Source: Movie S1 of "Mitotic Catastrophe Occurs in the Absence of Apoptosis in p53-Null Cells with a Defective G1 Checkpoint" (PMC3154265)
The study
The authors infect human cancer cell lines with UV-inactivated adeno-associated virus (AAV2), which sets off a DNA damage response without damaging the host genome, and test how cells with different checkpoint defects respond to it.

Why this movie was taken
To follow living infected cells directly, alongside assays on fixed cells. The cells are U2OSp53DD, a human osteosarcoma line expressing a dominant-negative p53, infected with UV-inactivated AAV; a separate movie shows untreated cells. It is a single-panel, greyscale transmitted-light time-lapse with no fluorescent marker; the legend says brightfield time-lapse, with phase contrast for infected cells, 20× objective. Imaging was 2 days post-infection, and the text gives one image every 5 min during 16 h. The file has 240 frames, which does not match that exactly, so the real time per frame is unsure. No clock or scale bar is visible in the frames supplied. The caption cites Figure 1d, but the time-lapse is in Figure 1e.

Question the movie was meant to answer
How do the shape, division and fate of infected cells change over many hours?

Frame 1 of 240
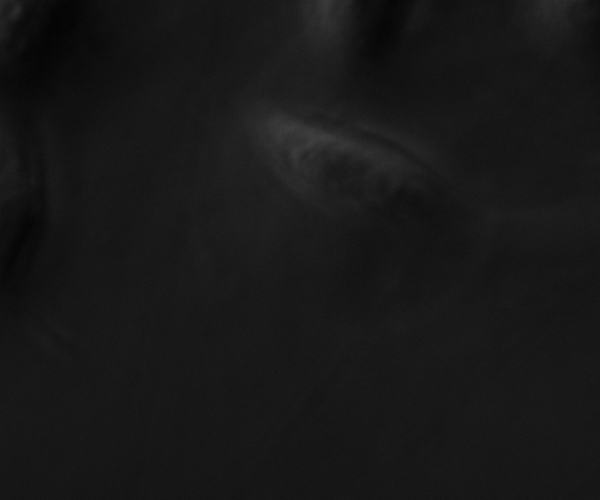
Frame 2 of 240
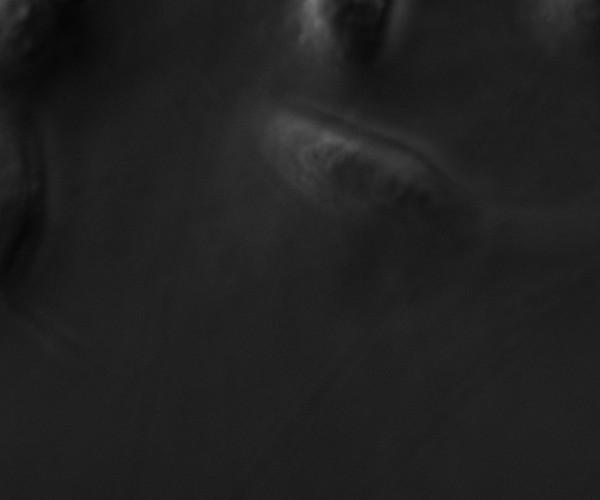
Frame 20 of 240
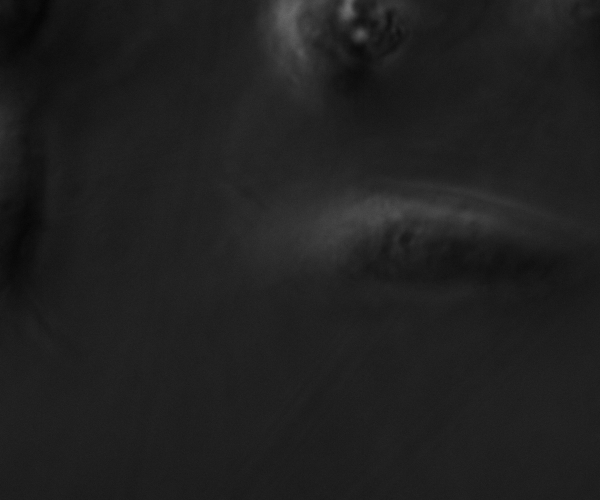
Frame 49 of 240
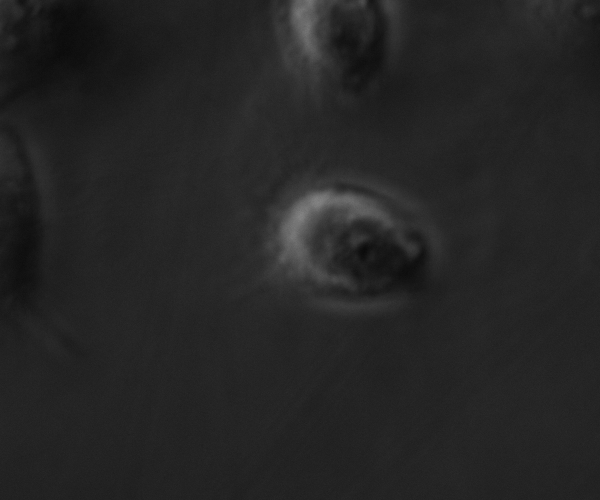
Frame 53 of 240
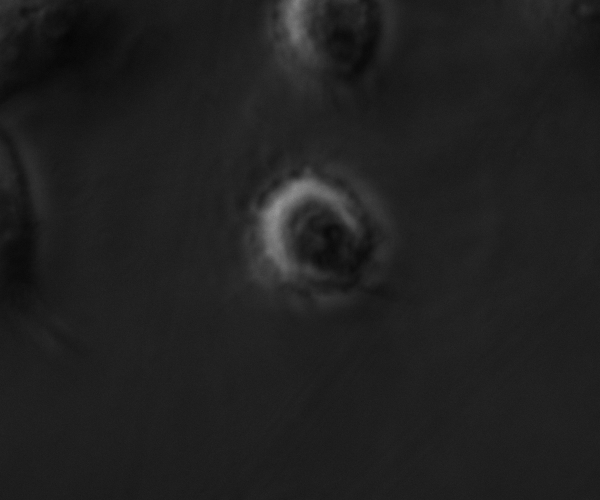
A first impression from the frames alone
The neighbours may be at different stages of one sequence: lumpy, smooth and inert, then ruptured. Seen: the upper neighbour carries shifting refractile lumps at about frames 2–35, is a smooth, still ball by 69, keeps a small bright granule in its interior with little movement through about 130–185, then loses its pale cytoplasm and rim between 211 and 212. The central cell goes through violent blebbing (83–175) and then an inert sphere (180–240), while the upper left cell is still blebbing at the end. Inference: rather than dying by different routes, as the summary suggests, they may follow the same course with offsets of many frames. The softening contrast of the central cell late in the movie could then be the early form of the fading that preceded the neighbour's rupture. The early refractile cluster slid out of view and may have been another cell or debris, so the first step for the neighbour is uncertain.

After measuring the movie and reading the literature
One rounded infected cell goes still, then bursts
One of the infected cells in view rounded up, abruptly stopped moving, faded and widened for about 100 frames and then burst; a second went still and began to fade at a similar pace but did not burst on film, and only that second one was seen to bleb violently first.

The test that would decide this finding cannot be run: no membrane-integrity dye, chromosome marker, wider field or later frames exist. The proposed full course, from rounding through violent blebbing and stillness to rupture, was seen in 0 of 4 cells in view. What survives is narrower: 2 of 4 cells went still and faded, and 1 of those burst.

The upper neighbour does burst. Between frames 211 and 212 its pale cytoplasm and rim vanish, leaving a granular remnant, with a step in brightness and texture absent from the central cell.

Its beginning was misread. The early lumps belong to a compact cluster that wanders over the upper right of a flat cell and slides out of view by about frame 42. The flat cell then rounds, leaving retraction fibres, as the central cell does. Nor was it still by 69. Its residual motion stays near 0.28 until 112 and sits at 0.10 from 113. The central cell reads 0.31-0.38 when quietly rounded, 0.7-1.1 in its violent phase and 0.08 when still, so the measure would have caught comparable blebbing in the visible part of the neighbour. The upper part is out of frame, so hidden blebbing remains possible.

Aligned to the start of stillness, both cells fade alike for 40 frames, to 0.89 and 0.91 of their starting brightness, and then diverge, 0.78 against 0.87 at 54 frames. The upper left cell does not fade, which argues against lamp or focus change. The neighbour widened from 132 to 151 pixels and the central cell by 3-6%. Against this, a second width measure of the neighbour failed, and its residual rose to 0.16-0.20 after 193. Swelling is thus less secure than fading.

I infer a shared late course in these two cells, ending in lysis in one. That stillness is death, that fading is dilution, and that the central cell would burst are untested. The untreated movie shows no rupture, but it is short and the motion measure fails there.

The source paper reports prolonged mitosis, distortion, death and differing responses. Figure 1e shows the central cell becoming a smooth sphere, with the neighbour cropped and unlabelled; Figure S1 shows fixed cells only. I found no account of the still interval or rupture in the passages read.

The ending is ordinary. Label-free work on drug-treated cells already describes blebbing followed by rupture and quiet swelling followed by rupture. What is left is this setting and one cell's interval of about 99 frames, plus an open question whether violent distortion is always needed.

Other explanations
1. Whole sequence shared, with the neighbour's blebbing above the frame or before frame 1. For: only its lower part is seen; a lumpy cluster is present early. Against: the cluster moves independently of an adherent cell that rounds later, and the visible part stays quiet over 45-113. 0.2.
2. Two entries to death, one violent (central, 1 cell) and one quiet (neighbour, 1 cell). For: the motion records differ about three-fold before stillness. Against: one cell each, one cropped. About 0.5, and compatible with a shared ending.
3. The changes at 113 or 212 are focus or illumination artefacts. Against: flat clean background and no matching steps in other cells. 0.03.
4. The central cell's fading is focus drift. For: small (13%), granules blur in the last frames. Against: the upper left cell stays at 0.96-1.05 over the same frames, though it lies at another position and height. 0.2.
5. The left-edge cell is a third case. Its halo is lost gradually from about 230 with dark streaks; rupture, re-spreading or an overlapping cell cannot be told apart. Not counted.

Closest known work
NEAREST OPENED: PMC6994697 (passages). Label-free time-lapse separates intense blebbing followed by membrane rupture/secondary necrosis from low-motion, low-density swelling followed by rupture. Same: both earlier courses and the rupture ending. Differs: prostate lines with staurosporine, doxorubicin and other treatments, not rounded AAV-infected U2OSp53DD cells. Left as new: only the setting and one cell's timing (about 99 still frames before rupture).
PMC3154265 (source, passages read): same movie; reports distortion, death and heterogeneity, not this ending in the passages read.
PMC10657445 (passages): membrane permeabilisation follows metabolic death and swelling activates NINJ1; a possible general basis for delayed rupture, untested here.
PMC3006339 (passages): fate and timing vary during mitotic arrest; not this terminal morphology in what I read.
PMC12401683, PMC12697764, PMC9047449: search abstracts only. Ref 29 was not found.

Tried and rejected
Circle fits to the rims jumped. Threshold-20 area of the central cell shrank with brightness. Contiguous-row width of the neighbour broke up. Absolute motion scores depend on contrast (a live spread cell scores as low as a still sphere), so normalised residuals were used. The normalised residual could not be used on movie S2 (empty area 1.0-1.1). An earlier statement of mine that the two cells fade at different paces throughout was dropped: aligned curves agree for 40 frames. The left-edge cell as a third rupture and real time from Figure 1e were rejected.

